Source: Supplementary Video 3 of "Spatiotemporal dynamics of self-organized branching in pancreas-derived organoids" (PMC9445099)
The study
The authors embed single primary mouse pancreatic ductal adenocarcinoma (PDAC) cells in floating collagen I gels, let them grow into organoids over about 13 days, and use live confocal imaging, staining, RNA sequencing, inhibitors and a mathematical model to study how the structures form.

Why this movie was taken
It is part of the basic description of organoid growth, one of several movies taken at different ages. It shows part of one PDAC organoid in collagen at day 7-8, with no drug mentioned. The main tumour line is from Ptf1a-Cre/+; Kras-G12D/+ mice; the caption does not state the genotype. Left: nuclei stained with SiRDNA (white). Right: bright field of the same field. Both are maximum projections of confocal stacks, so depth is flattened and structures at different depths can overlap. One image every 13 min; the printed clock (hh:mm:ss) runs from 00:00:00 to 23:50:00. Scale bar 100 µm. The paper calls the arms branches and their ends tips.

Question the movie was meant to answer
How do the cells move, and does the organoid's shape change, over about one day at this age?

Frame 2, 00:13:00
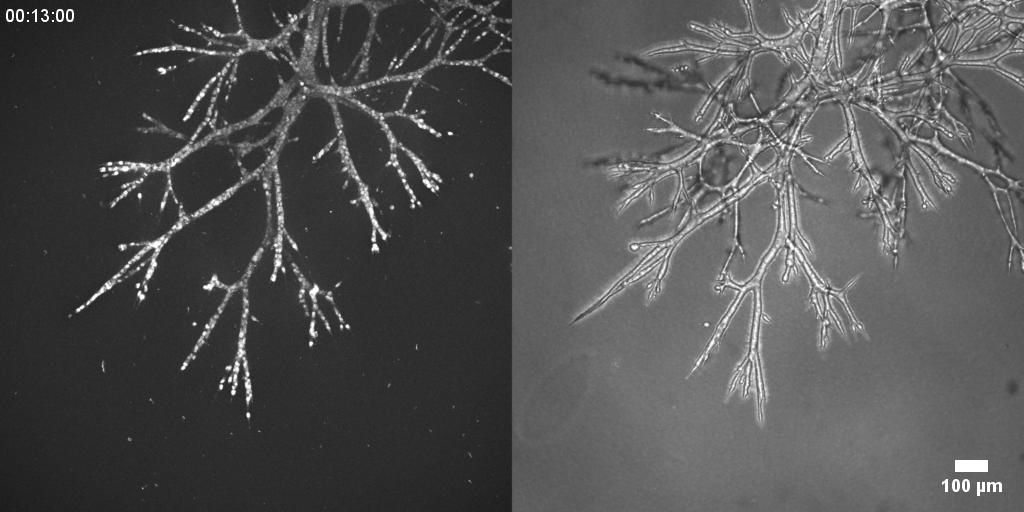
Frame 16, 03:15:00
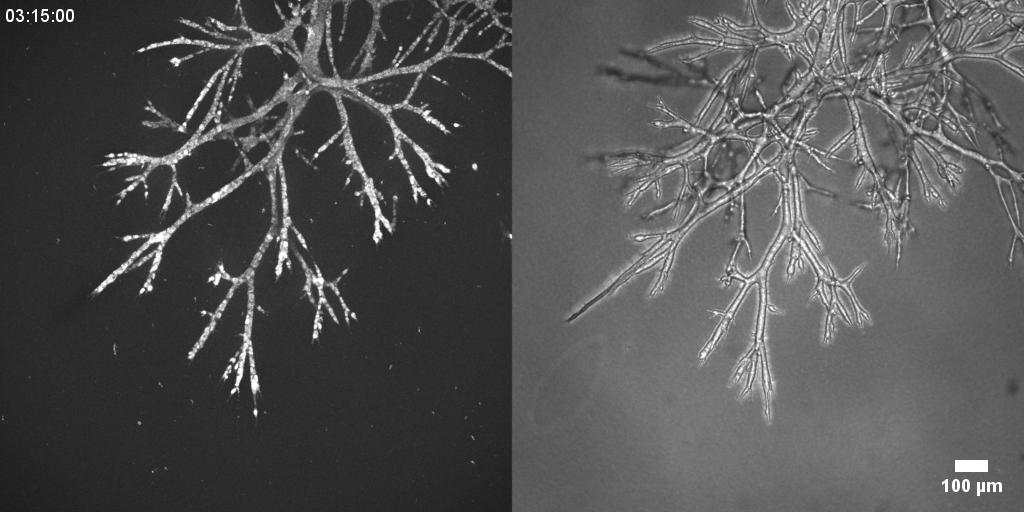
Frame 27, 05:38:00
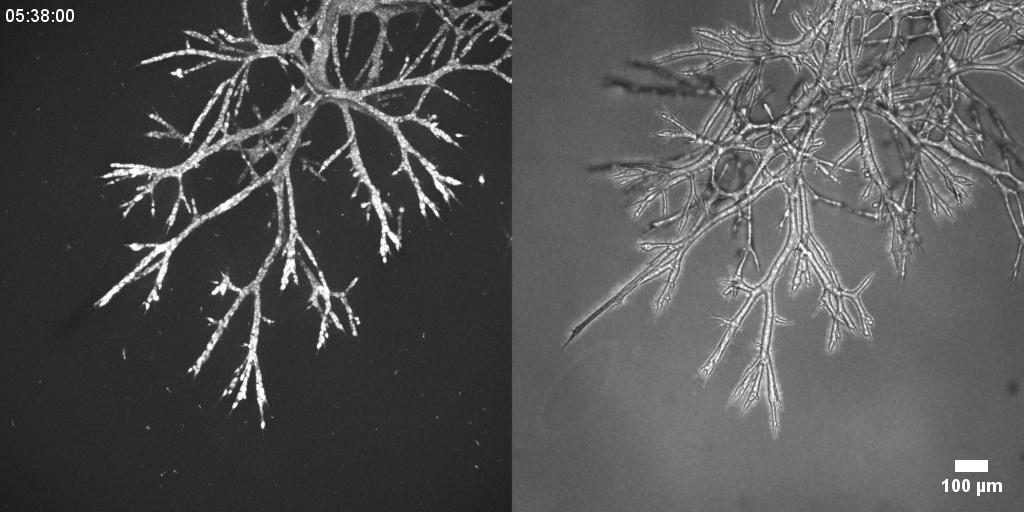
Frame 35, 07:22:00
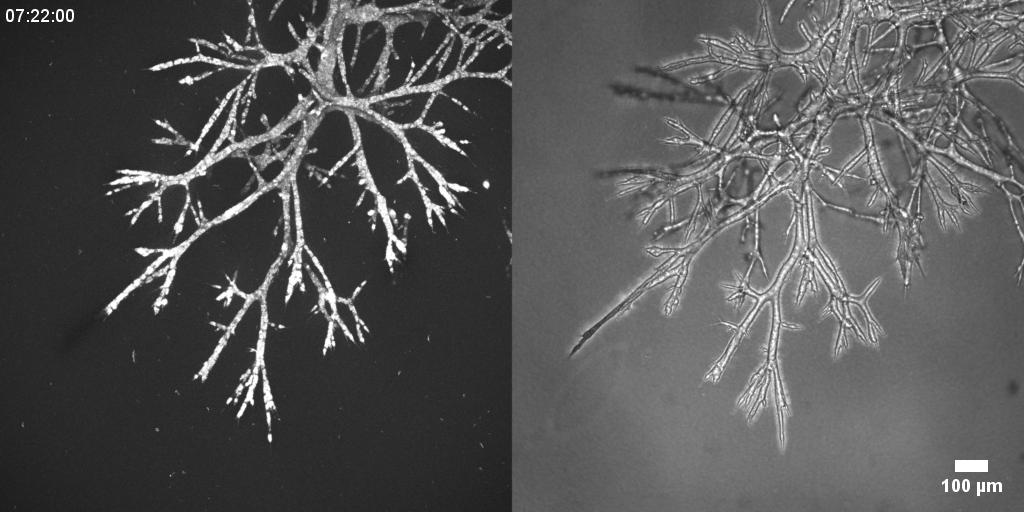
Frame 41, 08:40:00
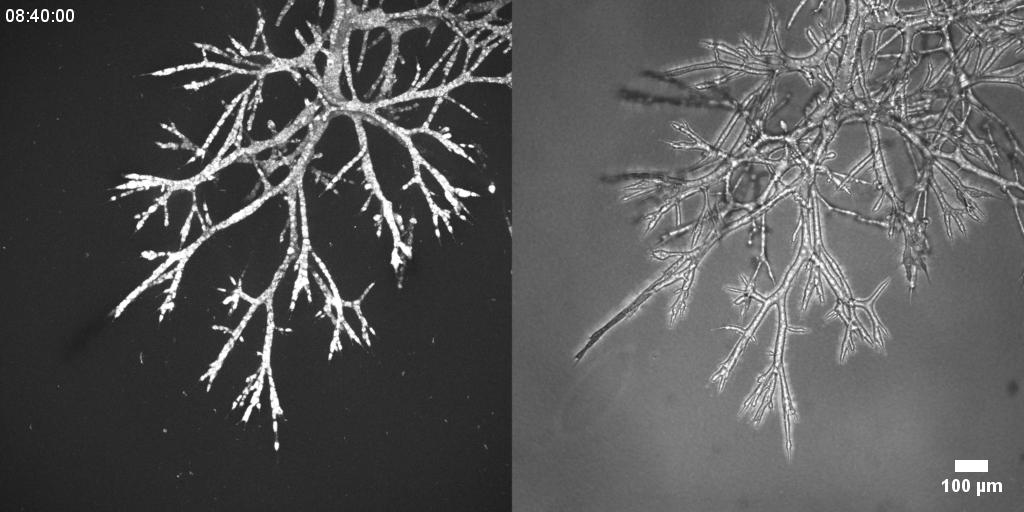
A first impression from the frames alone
Cell traffic inside branches changes from two-way to outward at about the time the collagen stops contracting and partly returns. Seen (notes): debris comes about 90-115 µm coreward until about 10-12 h, then goes back only a quarter to a half of that, while fork spacing stays within about 10 µm. Nuclei move both ways in one branch until about 05:38, coreward movement there has stopped by 07:22, and later distal nuclei move almost only outward. The nuclei therefore seem to switch hours before the gel reverses. Known: mammary organoids show coreward migration with pulling and outward migration with relaxation. Inference: the switch in migration may relax the gel rather than follow it, and the incomplete return suggests plastic collagen remodelling. Whole-gel shrinkage, tilt or pushing by branches are alternatives.

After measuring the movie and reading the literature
Gel shrinks and rebounds; no cell-flow switch shown
In one day-long movie the collagen around one branching pancreatic tumour organoid shrank by about 7% and regained about a third of that, but cells in seven of seven measured branch paths moved mainly outward from the start until after the gel had turned, so the reported switch in cell traffic is not supported.

Two tests that this claim needs cannot be run on this file: single nuclei in 3D and a cell-free gel. The rest comes from one organoid.

The first reader saw gel debris move toward the organoid and partly back, and thought that cells in the branches changed from two-way to outward traffic hours earlier, perhaps relaxing the gel. The gel half is real; the cell half is not supported.

The gel contracts by about 7% in length until 11.9 h and then regains about a quarter to a third. Contraction is nearly equal in both directions and near and far from the organoid, although the right half is uneven and near debris rebounds more than far debris. Much of the visible debris movement is a shift of the whole field. Twelve forks contract by only 2.7% and recover fully, so magnification is unlikely, and the change was too small to see by eye.

I removed this motion and made kymographs along seven branch paths. In seven of seven the median flow is outward in every time bin to 14 h, at about 5 µm/h when pooled. Coreward movement exists: the inner part of one path runs coreward at 4.5-7.4 h, and three others show up to about 20% at times. Over the inner 250 µm the pooled coreward share rises to 10% and falls to 2% by 9-12 h. That decline is in the direction the first reader described. But coreward signal in the clearest path does not stop by 07:22, is partly a bright patch spreading both ways, and fades while the display clips. Raising the gain on the same data removes most of it. Clipping is therefore enough to produce such a fade; whether it did is untested.

No lead or lag is established. Pooled flow is unchanged as the gel turns and slows from about 14 h, but one path slows before the turn, and the detrended correlation is nil.

Three of three other movies measured also contract early, one under aphidicolin; none rebounds by a third. This fits a bulk change of a floating gel, through handling or the joint pull of all organoids. The cause is untested. The rebound was unfinished, so it does not show plasticity.

The paper describes outward motion at this stage and plots tracks that flatten at about 18 h. It calls deformation negligible (Fig. 2b), which this movie does not fit. The nearest paper, on mammary organoids, ties flow direction to gel motion. What is left is one slow gel cycle in one tumour organoid, and a caution to subtract bulk gel strain before reading forces from beads.

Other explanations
Handling or medium equilibration, 35%: early contraction in 3 of 3 other movies including drug-treated; against, 12 h long, no cell-free gel.
Joint contraction by all organoids in the floating gel, 30%: known for such gels; against, needs partial release.
Local pulling by this organoid, 20%: near debris rebounds more (n=8 against 13), right half anisotropic; against, contraction equal near and far, skeleton compresses less than gel (outgrowth may stretch it). Incomplete return is not proof of plasticity: recovery was still under way at the end.
Mammary-like coupling of flow direction to gel, 5%: path C's coreward episode falls within the contraction and ends near the reversal; against, outward flow dominates in 7 of 7 paths during contraction.
Magnification or focus, 5%: against, gel and organoid in one image scale differently.
Tilt, 3%: overall strain nearly isotropic, but depth is flattened, so not fully excluded.
For late slowing: phototoxicity, dye load, maturation, or clipped edges looking static; cannot tell.

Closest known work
Nearest: PMC8115695 (passages opened), mammary organoids in floating collagen. Same: gel contraction with partial relaxation; whole-gel shrinkage cited as known; mostly plastic deformation. Differs: hour-scale cycles, strongest in front of branches, flow direction tied to gel motion. Left as new: one slow near-even cycle around one PDAC organoid at day 7-8, with outward flow on both sides of the turn.
PMC10903482 (passages opened): back-and-forth flow, turnaround about 108 min; no path here shows regular reversals.
PMC11069407 (passages opened): far-field collagen contraction around glioblastoma spheroids before migration, with solvent transport; spheroids.
PMC9445099 (source, opened): outward flow and late flattening.
PMC4582177: search result only, not opened.

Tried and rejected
Script for other movies returned nothing and was rewritten. Frames 1-3 had too few links and use image correlation. Centre of convergence not used: drift and strain are not separable. Space reversal flips sign exactly: no direction bias, but it does not test sensitivity to rare coreward cells; detection of path C's coreward streak is the only visible positive case. Lag correlation not relied on. Not possible here: 3D nuclei, cell-free gel, inhibitor by phase.

